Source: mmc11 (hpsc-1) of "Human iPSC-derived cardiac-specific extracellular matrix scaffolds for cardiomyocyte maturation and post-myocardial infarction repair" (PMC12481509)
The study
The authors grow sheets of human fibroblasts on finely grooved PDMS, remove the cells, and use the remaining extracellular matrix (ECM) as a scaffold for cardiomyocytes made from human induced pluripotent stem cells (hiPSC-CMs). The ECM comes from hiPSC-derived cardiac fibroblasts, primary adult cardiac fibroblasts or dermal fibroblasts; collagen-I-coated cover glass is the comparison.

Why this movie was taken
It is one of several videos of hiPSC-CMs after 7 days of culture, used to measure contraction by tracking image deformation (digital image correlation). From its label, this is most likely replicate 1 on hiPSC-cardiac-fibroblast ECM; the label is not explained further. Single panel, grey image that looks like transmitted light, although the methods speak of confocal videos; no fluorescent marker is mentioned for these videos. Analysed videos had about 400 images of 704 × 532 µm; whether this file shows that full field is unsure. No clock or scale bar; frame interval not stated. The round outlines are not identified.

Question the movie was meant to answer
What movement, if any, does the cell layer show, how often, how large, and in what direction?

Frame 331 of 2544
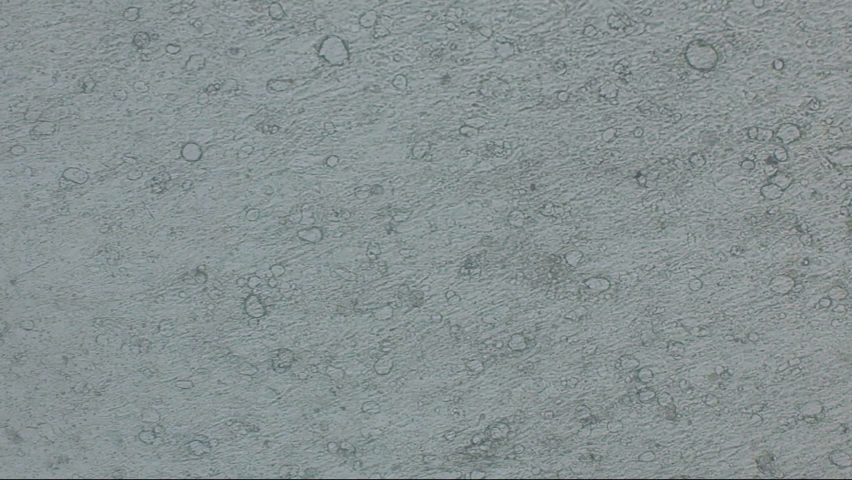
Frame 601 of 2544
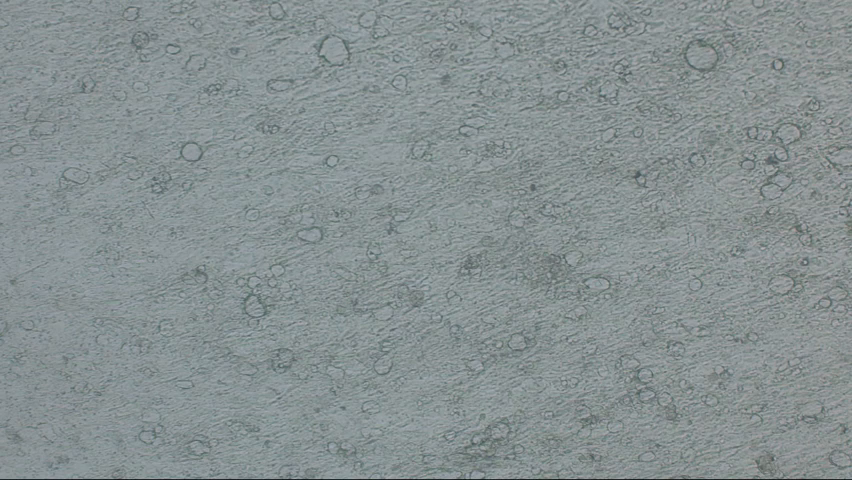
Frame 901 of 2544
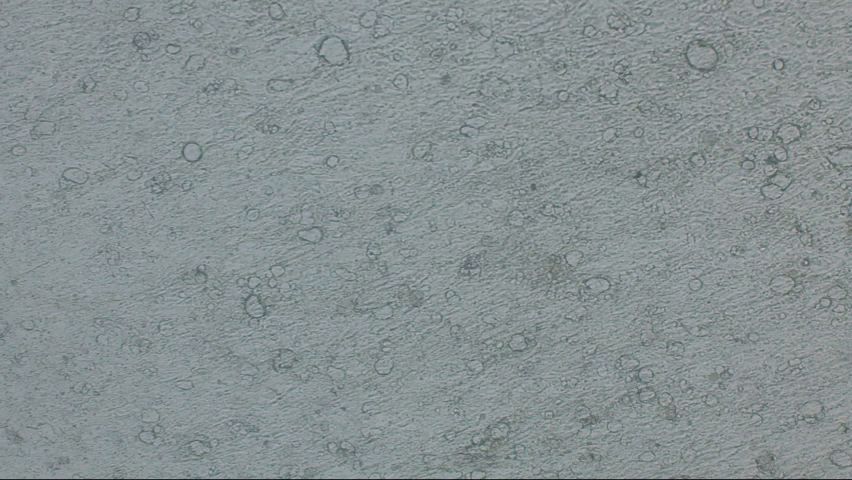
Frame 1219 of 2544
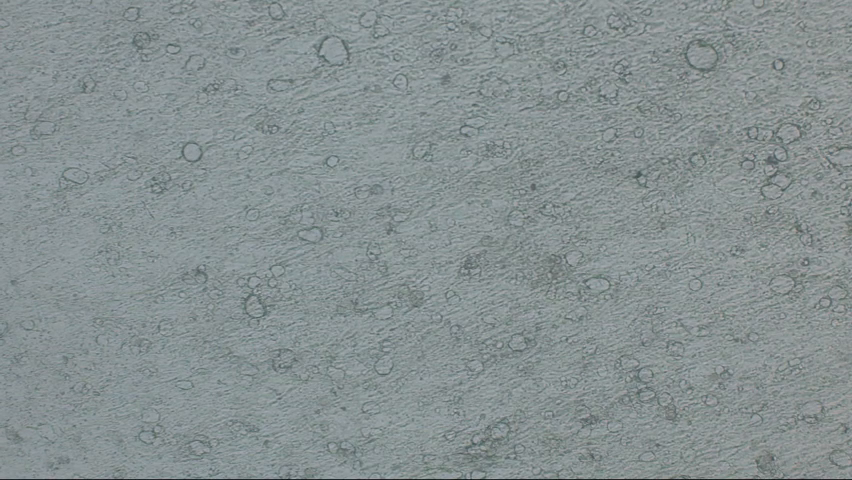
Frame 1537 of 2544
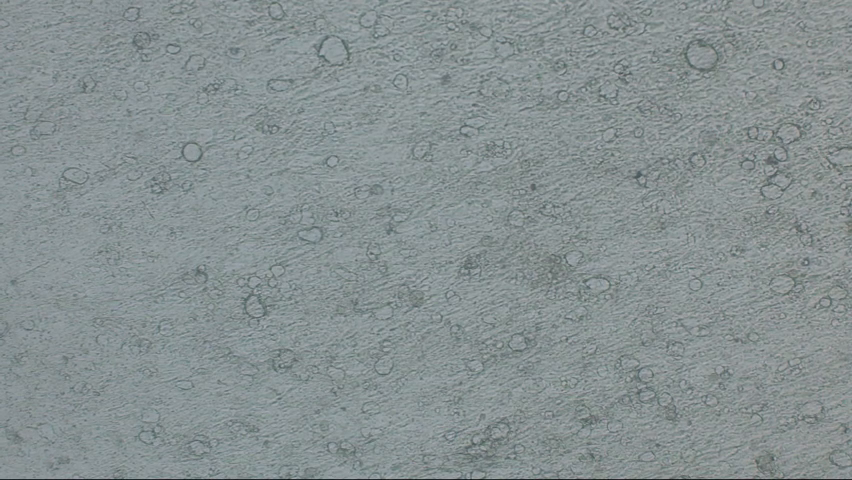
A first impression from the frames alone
The same side of the layer contracts first, probably in every beat but caught only when sampling falls early in onset. The notes report one side already contracting while the far side is still before the beats near 208, 538, 808, 1568, 1623 and 1773, always with the same side leading. Five of these six beats (all but 1568) are followed by a 50-51 frame interval, which is where the sampling sawtooth resets. It is therefore likely that the lead is present in every beat and becomes visible only at a favourable sampling phase. The rarity of capture suggests a lag well below one distinct image, perhaps one or two file frames. The lead could be propagated excitation, a nearby pacemaker, or shorter excitation-contraction delay. Contraction alone cannot separate these.

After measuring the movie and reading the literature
One patch of heart-cell sheet shortens early
In a beating sheet of human stem-cell heart cells, one small patch shortened ahead of the cells level with it in all 16 beats (of 45) whose onset was caught, but the apparent top-before-bottom order recurs in most other dishes and is probably caused by how the images were captured.

What failed or could not be tested comes first. The predicted partial onset before frame 1139 is absent. No voltage, calcium or force was recorded, so the cause is open. Only every 5th frame is available and 29 of 45 beats have no part-way onset image just before full contraction. The order of different image rows is unreliable.

What is seen: 45 regular beats, 16 with an image caught part-way up, and in 16 of 16 the patch left of the large round outline has already shortened. At frame 536 it has its full plateau change while the field is at 17 %. The first reader's observation is confirmed.

Is it tissue or camera? In four of five wells mapped the top contracts before the bottom, with little left-right difference (20/20, 9/9, 37/39 and 22/22 onset images). The fifth, mmc13, goes against it (11/33), and mmc4 reverses during relaxation. Row-by-row readout or partial screen refresh is the likeliest source of the still lower side, but this is inferred and the camera is not described.

The patch survives comparison with tissue in its own rows: row maximum in 18/18 onset images, and in 6/6 even-beat images when chosen from odd beats. With rows matched for stage its excess, 0.61, is the largest in this movie and in the five mapped. Other patches also lead their rows, less strongly, so 'first in its rows' is shown and 'first in the sheet' is not. Tissue converges on the outline from both sides. Strain reaches about -1 % and eases to about -0.5 %, in 43 of 45 beats, but easing is common elsewhere, and this pair ranks fifth of 54. Its presence in all beats therefore remains an inference.

Sampling phase plausibly explains the rarity: consecutive captured stages slide back 0.51, 0.25, 0.17, 0.02. The lag is roughly one file frame, perhaps 50 ms if Fig. 6B's rate applies; Fig. 7D shows a broad range of rates, so that figure is loose. At the paper's conduction speeds a normal wave would cross in a few ms, so local mechanical or excitation-contraction differences are likelier.

The paper reports peak strain and rate and speaks of uniform beating. PMC9299844 already describes multiphasic local contraction with early shorteners later stretched, and PMC7511828 contraction order that departs from excitation. What is left as new is one patch in one well, and a caution against top-to-bottom timing in these videos.

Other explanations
Propagated excitation at the paper's speed: about 5 %. At 20-35 cm/s (paced, other monolayers) under 1 mm takes a few ms, well below the inferred lag. Slow local conduction is not excluded.
Nearby pacemaker: about 10 %; untestable here, and alone it would not give so long a lag at normal conduction.
Shorter local excitation-contraction delay: about 30 %, included in the best explanation and not separable from force or stiffness.
Passive pull from tissue above the frame: about 15 %; the patch touches the edge, but displacement converges from both sides on a point within the field.
Readout or display artefact: under 5 % for the patch against its own rows, about 70 % for top against bottom.
Compression holding old blocks: under 5 %; same patch in 16/16 and strain overshoot.
Selection of the most extreme patch: reduced by the first reader naming it beforehand and by the split-half test (6/6).

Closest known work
PMC9299844 (opened, passages), nearest: hiPSC-CM monolayers on rigid surfaces show multiphasic contraction although action potentials in the same areas are identical; its model has some cells shortening first and then being stretched as neighbours' force rises. Same: early local shortening, then give-back. Differs: glass or plastic. Left as new: only one fixed patch followed through captured onsets in one well, probably on fibroblast ECM.
PMC7511828 (opened, passages): contraction starts from multiple sites and its order need not follow excitation. Differs: excitation was recorded, no ECM scaffold.
PMC8886216, PMC5805275, PMC12642980: listed only, not opened; beating-video methods.

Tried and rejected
Top-bottom order as a tissue wave: judged unlikely, not excluded. Predicted partial onset before 1139: came out against; patch -0.04 at 1131 and 1136, and 1141 is already at 0.82; a miss can arise from sampling phase. Link with 50-51 frame intervals: not testable with every 5th frame. Give-back as a special mark of this patch: dropped, rank 5 of 54. Best leading patches in other movies were picked after the fact; the split-half test holds well in mmc4 and partly in mmc13 and mmc15, but fails for the top band of mmc12. First multi-movie run gave no output, rerun in checks.

